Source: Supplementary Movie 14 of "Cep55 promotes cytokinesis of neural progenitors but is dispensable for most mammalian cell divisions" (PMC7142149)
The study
The authors test what the protein Cep55 and the membrane-remodelling ESCRT-III complex do in abscission, the final cut of the thin intercellular bridge between two daughter cells. They use knockout mice and cultured mouse cells, including neural progenitors and fibroblasts.

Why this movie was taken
ESCRT-III subunits might replace one another, so two related ones were targeted together. The cells are primary tail tip fibroblasts from Chmp4C knockout mice, treated with pooled siRNAs against Chmp4B (mice have no Chmp4A gene). They grow on poly-L-lysine, because the substrate a cell attaches to can influence abscission. It is a single phase contrast view in grey, with no fluorescent marker; the authors' arrows mark cells to follow. The printed clock runs from 0 to 690 min; the frame interval is not stated. Scale bar 20 µm.

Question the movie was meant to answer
How do fibroblasts without Chmp4C and depleted of Chmp4B behave on this substrate, and what happens to any cell that enters division?

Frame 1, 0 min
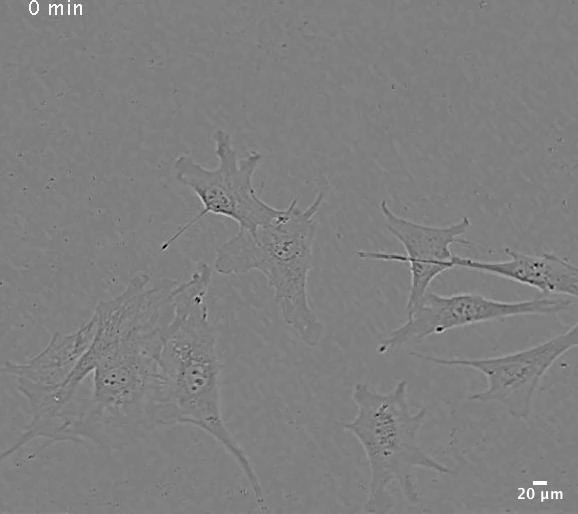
These are primary fibroblasts, and all of those in view are in interphase: flat and spread, with nucleoli visible as dense spots inside several nuclei and no rounded mitotic cell. Long processes and concave edges between attachment points suggest cells under tension and gripping their substrate. Poly-L-lysine is a non-specific adhesive, and human fibroblasts kept in suspension and then plated on it attach without spreading, migrating or separating (PMC5823655). These cells are well spread, so they have probably added matrix of their own that integrins can hold. One cell has a thin process ending in a dense tip. With no partner at its far end, this is more likely a trailing tail or retraction fibre than an intercellular bridge. Neighbours overlap elsewhere, but phase contrast alone cannot show whether any are still joined after an earlier division.

A dividing fibroblast normally rounds up, separates its chromosomes and constricts an actomyosin furrow, leaving daughters linked by a microtubule-filled bridge around a midbody. In other mammalian cells, Cep55 helps recruit ESCRT-III there; CHMP4 subunits polymerise beside the midbody and, with the ATPase VPS4, help sever the membrane. Respreading daughters also pull on the bridge, so adhesion can matter.

Here Chmp4C is absent and Chmp4B targeted, testing whether cells can abscise when neither can readily cover for the other. Chmp4B also serves endosomal sorting, membrane repair and nuclear envelope resealing, so its loss could harm cells outside division. The frame cannot show how much Chmp4B remains, but the cells are still attached and well spread.

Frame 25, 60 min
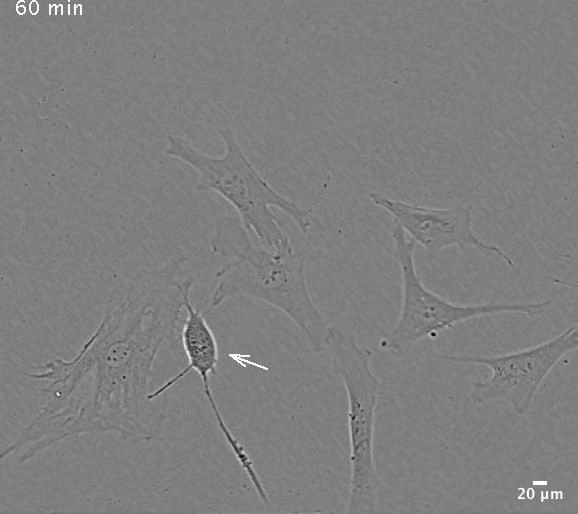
The arrowed fibroblast is probably entering mitosis. It stays broad and flat for about the first half hour, begins narrowing by 40 min, then rapidly draws in to a compact, refractile body by 60 min. Its nucleus and nucleoli can no longer be made out, although the thicker cell body could also hide them. In other cells, Cdk1 activity dismantles most focal adhesions at mitotic entry while RhoA and myosin II tighten the cortex. Here the long thin arms left behind, one with beaded swellings, fit cytoplasm withdrawing from places where the cell still grips. A dying or stressed cell can also contract, and no chromosomes or furrow are visible to settle it. Its neighbours remain spread and motile, arguing against general detachment.

The upper cell has retracted its dense-tipped process with no partner attached, supporting the trailing-tail reading. Abscission has not yet been tested: no daughters or bridge have formed.

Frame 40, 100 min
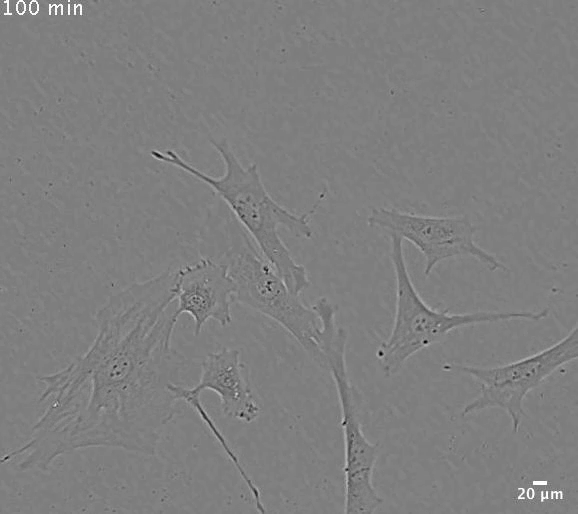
The arrowed fibroblast was in mitosis, and it has now divided: the stress or death alternative can be dropped. By 70 min a furrow has pinched it into two lobes, each holding a dense bar that is probably segregated chromatin, while blebs at the outer poles fit strong cortical contraction. Furrowing therefore does not visibly fail in these Chmp4-targeted cells, as expected if ESCRT-III acts later, at the membrane cut.

Both daughters flatten within about 10 min and then move apart. The lower one reclaims the forked arm left at rounding, so old adhesions probably guide its respreading. Nucleolus-like spots in the upper daughter by 100 min suggest its nucleus is re-forming.

At 90 min a thin process lies between the daughters; at 100 min a clear gap shows no obvious bridge. This could be abscission, mechanical rupture, or a bridge too fine for phase contrast. Abscission often takes an hour or more in other mammalian cells, so so early a separation needs later frames to confirm it.

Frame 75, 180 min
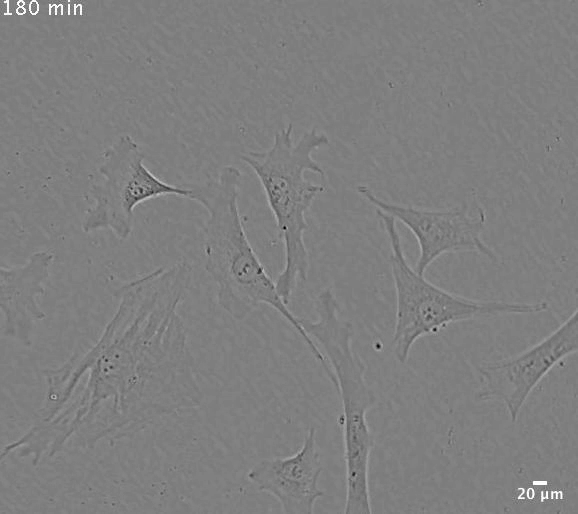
The two daughters now behave as independent, migrating cells, making a persistent bridge much less likely. The upper daughter elongates by 140 min with a tail still held at the edge of the large flat neighbour, then frees it and moves off quickly by 150 min. By 180 min it has a broad front facing away from its sister, and its tail points to another fibroblast, so this is probably a trailing adhesion and not a bridge.

The lower daughter lets go of its forked arm between 110 and 130 min, respreads, then moves the opposite way. The old adhesions therefore gave only temporary anchorage. Fronts like these usually depend on Rac-driven actin growth, with myosin II pulling in the rear.

No midbody is seen, so residual Chmp4B, another cutting route or traction-driven rupture could each explain the separation. Both daughters have survived so far, and no other cell rounds up.

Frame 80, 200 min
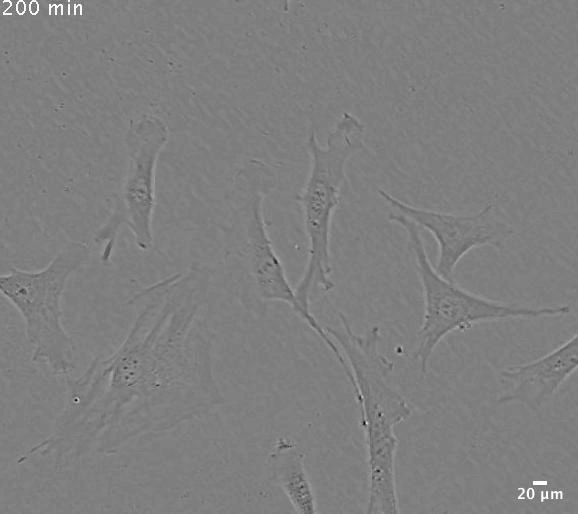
The upper daughter completes its detachment and repolarises, as a normal interphase fibroblast would. By 190 min it has split its broad front into opposing lobes while its tail still reaches the neighbour. By 200 min the tail is gone and the cell is a narrow spindle, with a ruffled front at one end and two trailing points at the other. The competing lobes probably represent Rac-driven actin growth at two sites, one of which won once the old rear adhesion let go. The tail withdrew without pulling a partner along, which strengthens the trailing-adhesion reading over a bridge.

Other fibroblasts also keep remodelling: the slender lower cell extends new ruffles from its front and flank. A long, beaded process from the central fibroblast still lies along it. That could be a tail or an older bridge, but no division there was seen. No cell rounds up, so abscission gets no new test; motility remains intact.

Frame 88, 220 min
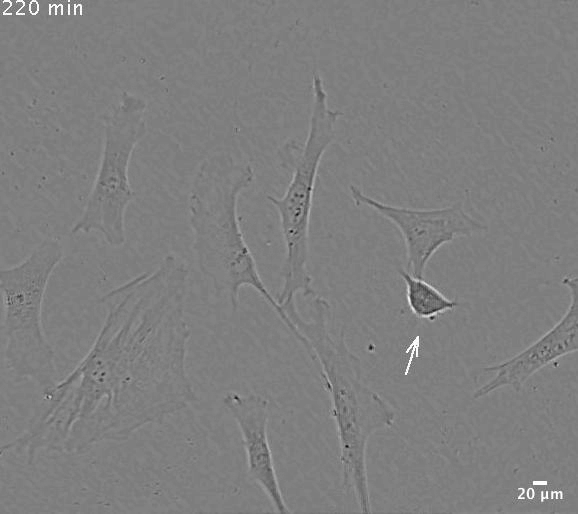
A second fibroblast, the newly arrowed one, is probably entering mitosis, giving Chmp4-targeted cells another possible test of abscission. At 210 min it has withdrawn its lower process but keeps its long side arm and a discernible nucleus. By 220 min the arm has collapsed and the cell is compact and refractile, with only two short points, one beside its neighbour's tail. Adhesion loss and cortical myosin contraction would explain this, as for the first dividing cell. Its remaining points suggest incomplete rounding, and contraction from stress or death stays possible until a furrow appears. The neighbour remains spread, so any failure of adhesion is local.

The upper daughter frees its dense trailing tip between 210 and 220 min and stays polarised, showing no delayed harm. The central fibroblast spreads a broad lamella away from its beaded process, which still reaches the slender lower cell. That persistence leaves tail versus older bridge unresolved.

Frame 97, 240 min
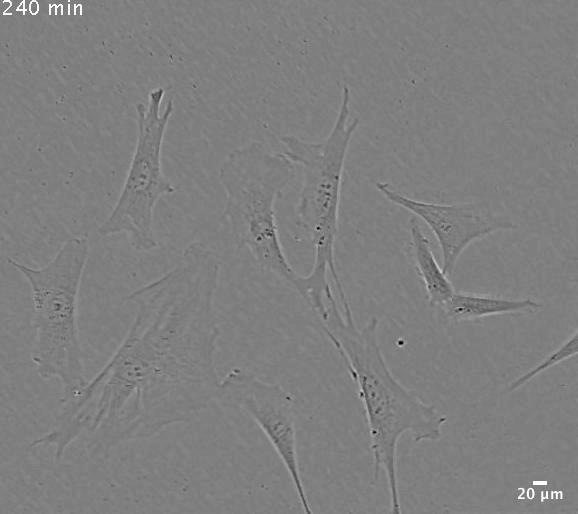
The second arrowed fibroblast was in mitosis and has now divided, so stress or death can be dropped here too. By 230 min a furrow indents the cell between two dense curved bars, probably segregated chromatin, and small blebs fit a contractile cortex. Again Chmp4-targeted cells complete furrowing without visible trouble, placing any defect at the later membrane cut.

By 240 min both daughters have flattened into narrow wedges extending in different directions, roughly along the two points kept through rounding. As in the first division, residual adhesions probably steer their respreading, with integrin contacts rebuilding as Cdk1 activity falls. Their inner ends still meet, where a short bridge could be hidden; simple contact would look similar. Abscission is therefore unresolved, and divergent traction may soon load any bridge.

The neighbour stays spread beside them. The central fibroblast's process still overlaps other cells' tails, so its nature remains unclear.

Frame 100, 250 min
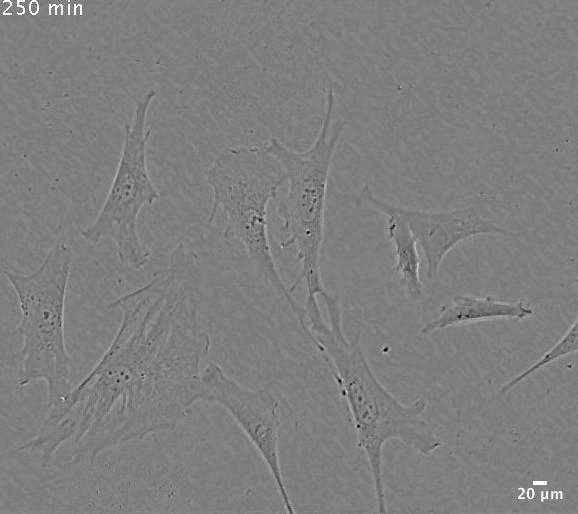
The second pair of daughters comes apart within about 20 min of furrowing. Their inner ends met at 240 min; by 250 min they are separated by a clear gap of a few tens of micrometres, with no visible bridge or midbody. The lower daughter's inner end now tapers past its sister instead of pointing at it, which argues against a taut link, although a thread too fine for phase contrast could persist. Divergent traction probably opened the gap. As in the first division, rapid membrane cutting by residual Chmp4B or another route, or mechanical rupture, could explain it.

Both daughters ruffle along their edges, suggesting renewed Rac-driven actin growth and adhesion as they return to interphase. Neither shows visible damage.

The central fibroblast advances its lamella, drawing its process into a thinner strand that still reaches the slender lower cell. This fits a stretched trailing tail, but an older bridge is not excluded.

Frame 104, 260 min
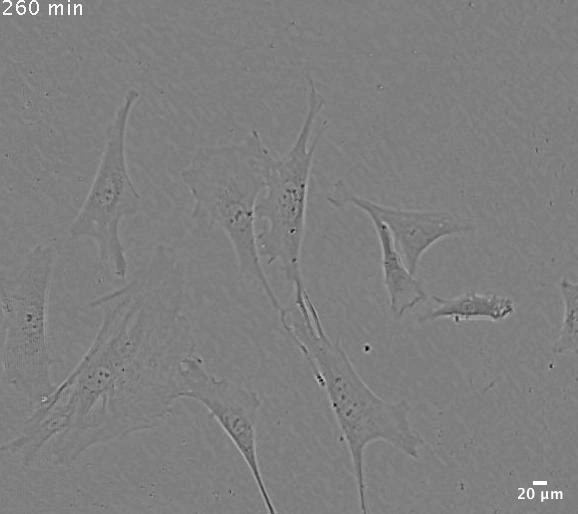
The second pair's daughters are still respreading, but they are no longer simply moving apart. After allowing for a shift of the whole field, the upper daughter has lengthened along the neighbour's edge and spread a broad front toward its sister, while the lower daughter has pulled in its tapered inner end and ruffles strongly at the far end. One corner of the new front now nearly meets the sister. Rac-driven actin growth and fresh integrin contacts probably power this re-approach, so my "divergent traction" fits the initial parting at most. A broad front does not look like a cell end pulled by a taut bridge, but a slack, fine thread could persist, so separation remains unproven.

At the field's edge, another fibroblast has rapidly retracted its long tail, leaving a faint streak near the old tip, probably torn membrane or adhesion remnants. In the central group, the slender lower cell's fork has narrowed into close parallel strands, perhaps under tension. The central fibroblast's process still overlaps that cell, unresolved.

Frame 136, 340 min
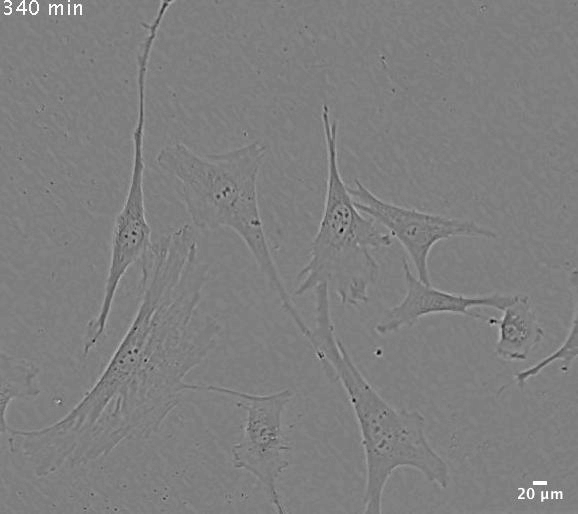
The second pair's daughters come back together, then begin to part again. By 270 min the upper daughter lets go of its neighbour's edge, contracts and meets its sister. At 280 min the two bodies lie end to end, joined by a narrow, dense neck; by 290 min they overlap as one ruffling mass. Chance contact between motile cells could explain this, but so could a bridge too fine for phase contrast, drawing them together once the grip was lost. The neck could be that bridge, shortened and thickened, or simply two overlapping cell ends. The 250 min gap is therefore weaker evidence for abscission than I suggested.

Furrow regression looks unlikely: a nucleus is already distinct in the rounder cell at 290–300 min, and by 330 min two bodies are clearly separate, one a spread spindle, the other small and ruffling. At 340 min they still touch through a thin process beside a dense dot. That dot is no midbody: it lay on the mother's lower edge before she rounded and has stayed with the pair since, so it is probably adherent debris. The final cut remains unproven.

Elsewhere, one central cell frees its lower process and spreads a broad lamella, while its companion's long tail still reaches the slender cell. Adhesion turnover and motility persist, and no new cell rounds up.

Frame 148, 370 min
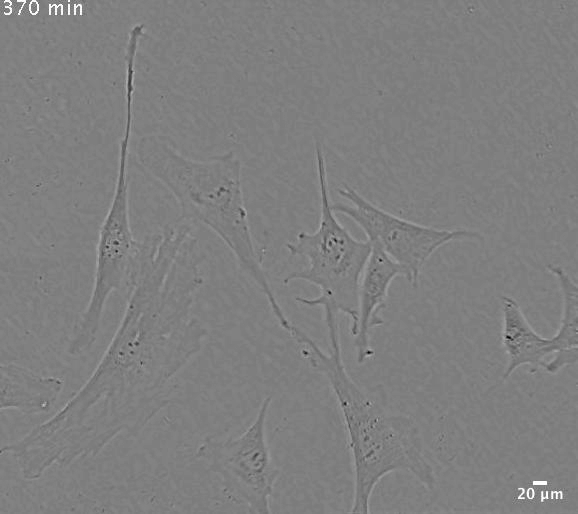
The second pair's daughters finally part, and this separation is far more convincing than the 250 min gap. By 350 min the spindle-shaped daughter has snapped back its arm into a dense knob, leaving roughly 100 µm of open substrate between the sisters; by 370 min the gap is about 130 µm and their nuclei lie over 200 µm apart, with no visible bridge. The recoil suggests stored myosin II tension released when a contact or thin link gave way. The knob is probably bunched cytoplasm; it is no longer distinct by 360 min. Late abscission, traction-driven rupture or simple loss of contact would all fit.

Both daughters stay spread and motile: one wedges between two neighbours, the other meets the fibroblast at the field's edge. Two other fibroblasts retract long processes, as expected of tails losing adhesion, while the central companion's tail still overlaps the slender cell. No new cell rounds up.

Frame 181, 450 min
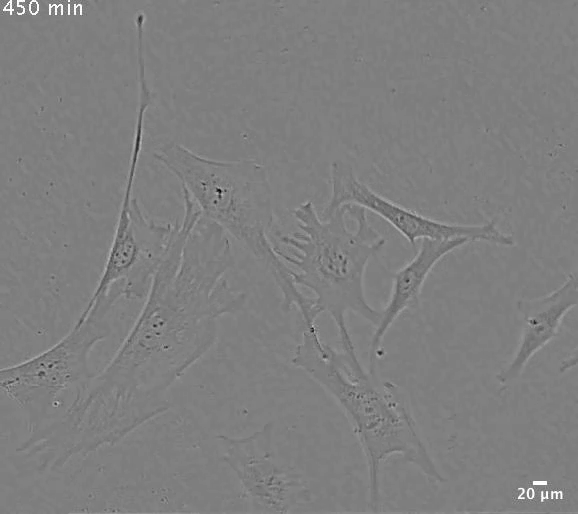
The second pair's daughters stay apart and behave as independent interphase cells, strengthening the case that any bridge is gone. The wedged daughter sends out several arms between 390 and 420 min, then by 430 min drops the arm lodged between its neighbours and becomes a spindle along one neighbour's edge. Competing Rac-driven protrusions, settled by losing one adhesion, would explain this. Its sister briefly contracts at 380 min, respreads within about 10 min and elongates without furrowing, so this is probably myosin-driven repolarisation, not mitosis. More than 100 µm of open substrate still separates them, and their nuclei are about 200 µm apart.

A dense dot lies beside the wedged daughter's tail tip, not between the sisters. It cannot be a midbody remnant of this division: it was already at the tip of the mother's lower process at the start of the movie and stayed on bare substrate when she withdrew. It is probably debris or an old scrap of cell stuck there.

The central fibroblast withdraws its upper process by 390 min and later grows finger-like protrusions. Its companion's tail still overlaps the slender cell. No cell rounds up, so abscission gets no new test.

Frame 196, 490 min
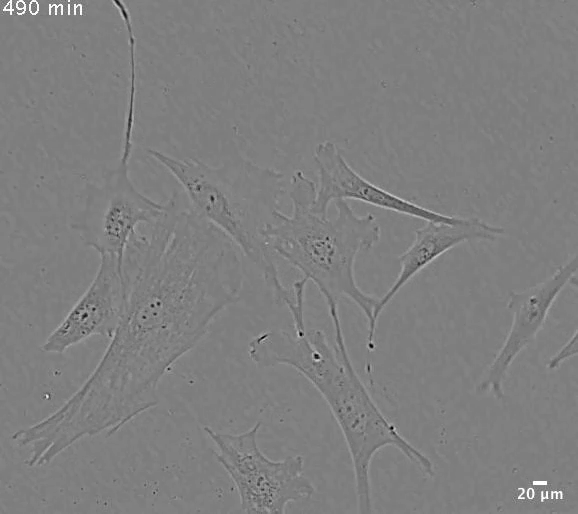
The fibroblasts keep turning over adhesions and migrating, and none rounds up, so abscission gets no new test. The cell at the field's edge, beside the large flat neighbour, stays stretched until 480 min, then frees its rear and shortens sharply by 490 min. It remains flat with a visible nucleus, so myosin-driven tail release is more likely than mitotic entry.

The second pair's daughters stay apart, with an intact, spread body each. The wedged daughter's tail reaches past the dense dot at 460 min, then thins to beads, probably a retraction fibre left by the withdrawing tail. The dot holds its place on the substrate while the tail changes, as it did before this cell was born, so it is adherent material that the tail happens to cross, not part of a bridge.

The central fibroblast replaces its fingers with broader ruffles. Its companion's tail has narrowed and seems to be losing contact with the slender cell, which favours a trailing adhesion, although strands overlap there.

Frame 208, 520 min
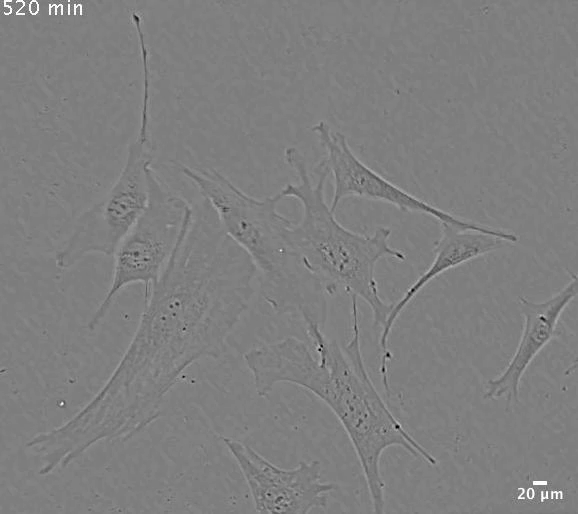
The companion finally breaks its overlap with the slender cell. By 510 min its tail is gone, the slender cell's beaded process has recoiled separately, and by 520 min the companion spreads a lamella in that region. This strongly favours trailing adhesion over an old bridge. Renewed actin growth where a tail was released suggests polarity shifting as adhesions turn over.

Near the large flat neighbour, the cell that freed its rear by 490 min now advances about a cell length along that neighbour, its nucleus carried about 100 µm and a thin tail left behind. The cell beside it spreads a broad front in the opposite direction, so they slide past each other. That second cell's long process still ends in a dense free tip with no partner, as expected of a tail.

The second pair's daughters remain separate and spread. A long arm running from the central fibroblast down the slender cell's flank thins to a beaded thread near its upper end, probably as it is stretched, while the dense dot stays put on the substrate. No cell rounds up, so motility continues without a new test of abscission.

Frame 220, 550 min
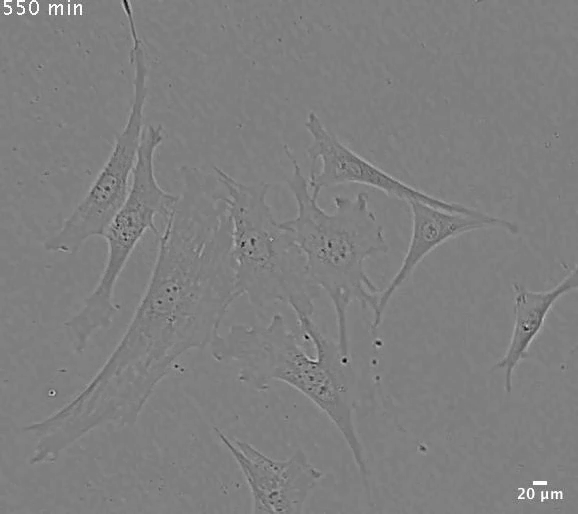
Old tails are shed here, each leaving material behind as the cell draws back. The wedged daughter shortens its tail between 530 and 550 min, and the strand ahead of it breaks into separate beads that stay on the substrate. This fits a retraction fibre pearling and snapping once its cytoplasm has drained. The dense dot sits in that row as a stationary scrap on the substrate, not an active bridge.

The long arm between the central fibroblast and the slender cell's flank lets go of its far tip by 530 min, leaving a dense scrap joined by a straight, fine thread, probably because adhesion there outlasted the arm. A dense knob on the arm draws back about 60 µm toward the central fibroblast in those 10 min, and by 550 min it forms the tip of a shorter process hanging from that cell. Which of the two cells owns the arm is still unclear, as they overlapped along its length.

Beside the large flat neighbour, one cell refills its thin tail with cytoplasm for roughly 100 µm while the tip stays anchored, so a tail can be re-used as a front. The second daughters remain separate, and no cell rounds up.

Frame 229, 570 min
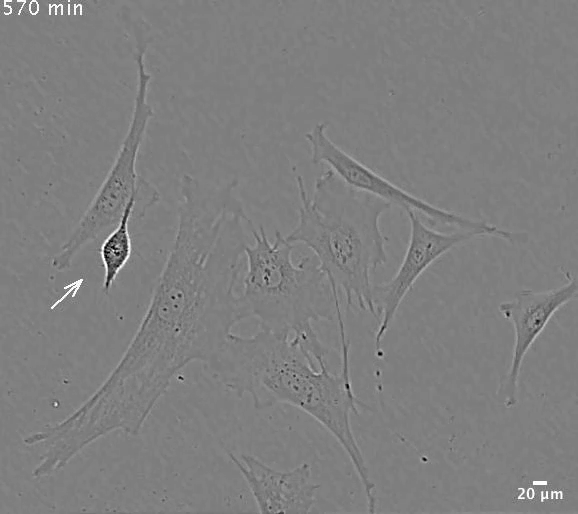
A third fibroblast, newly arrowed beside the large flat neighbour, is probably entering mitosis. At 550 min it is well spread; by 560 min it has given up its side arms, drawn its lower lamella into a dense tip and narrowed, with a nuclear outline still faintly visible. By 570 min it is a compact, refractile spindle less than half its former length. As in the first two divisions, focal adhesion loss and RhoA-driven cortical tension would explain this. Two tapered ends show rounding is incomplete. Stress or death remains possible because no furrow or clear chromosome bars are visible, so abscission is not yet tested. Adjacent cells stay spread.

The dense-tipped process now thins toward the central fibroblast's lower edge, so it is more likely that cell's draining tail than the slender cell's arm. The elongated neighbour retracts its long tail, and the companion grows fingers where it drew back its upper edge. The second daughters stay apart.

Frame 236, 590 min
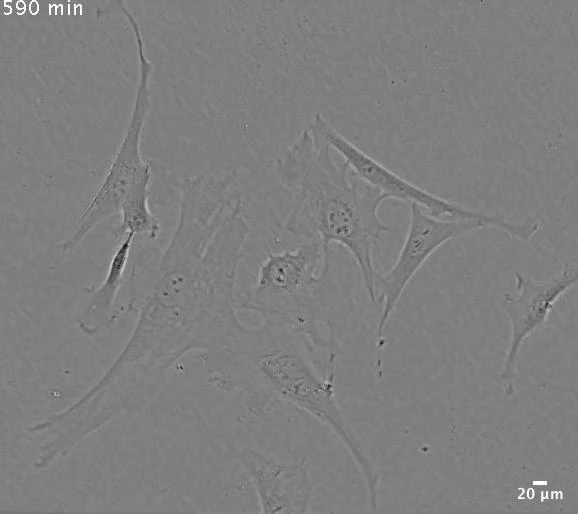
The third arrowed fibroblast was in mitosis and has now divided, so stress or death can be dropped here as well. By 580 min it holds two separate dense bodies, probably segregated chromatin, with a slight waist between them and blebs near both ends, fitting late anaphase in a contractile cortex. By 590 min the upper daughter has flattened against the elongated neighbour, while the lower one spreads a thin lamella the other way, along the old axis. Residual adhesions again probably guide respreading as Cdk1 activity falls.

For the third time, Chmp4-targeted cells furrow without visible failure. The lower daughter tapers to a fine point at its sister, where a young bridge could lie; no midbody is visible, and so early a connection says nothing about defective abscission.

The dense-tipped process has lost the central fibroblast by 580 min and collapsed onto the slender cell's flank by 590 min, so my preference for the central fibroblast as its owner is weakened; a torn-off tail remains possible.

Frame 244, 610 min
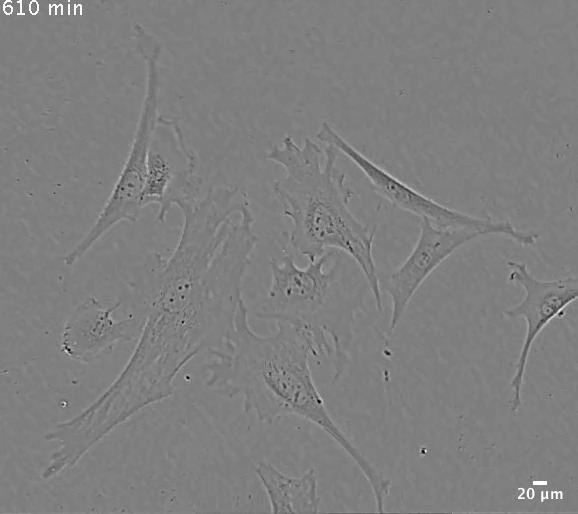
The third pair of daughters pull a thin link out between them, and it is gone within about 30 min of furrowing. At 600 min they are joined by a dense strand roughly 100 µm long, as the upper daughter moves up beside the elongated neighbour and the lower one spreads the other way. By 610 min no strand is visible across roughly 150 µm of open substrate. This is the clearest candidate bridge so far, though no midbody is distinct and the strand's thickness suggests it includes the lower daughter's tail. The short pointed remnants on that daughter fit recoil under myosin tension. Traction-driven rupture seems likely at this speed, but cutting by residual Chmp4B or another route remains possible.

Both daughters respread, the upper with a broad lamella, so neither shows obvious harm from membrane breakage.

The slender cell's dense clump shrinks to one dot while its lamella widens, fitting collapse of an old tail. The second pair stay apart.

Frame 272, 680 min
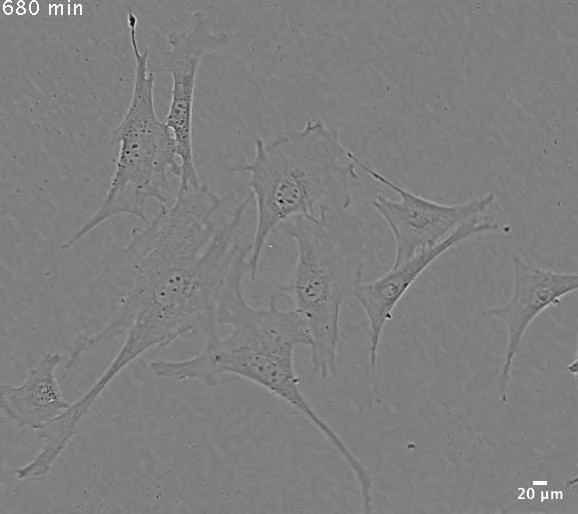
The third pair of daughters go their own ways as interphase cells, strengthening the case that their link is gone. The upper one shows a nucleus by 620 min, then becomes a spindle beside the elongated neighbour; the lower one contracts briefly near 630 min, respreads and crawls the other way. Their nuclei are now about 450 µm apart, with the large flat neighbour lying between them and no visible strand, but motility cannot tell cutting from rupture.

The second pair's wedged daughter re-extends its process past the dense dot by 630 min. The dot still holds its place until about 650 min; by 680 min it lies about 50 µm nearer the cell body. After lying on the substrate since before this cell's mother divided, it has probably been captured and carried inward on actin flow. Its age rules out a midbody remnant of this division, though what it is remains unknown.

The central fibroblast drops its long arm between 630 and 640 min, then spreads a lamella and forms a tail elsewhere, as adhesions turn over. No cell rounds up.

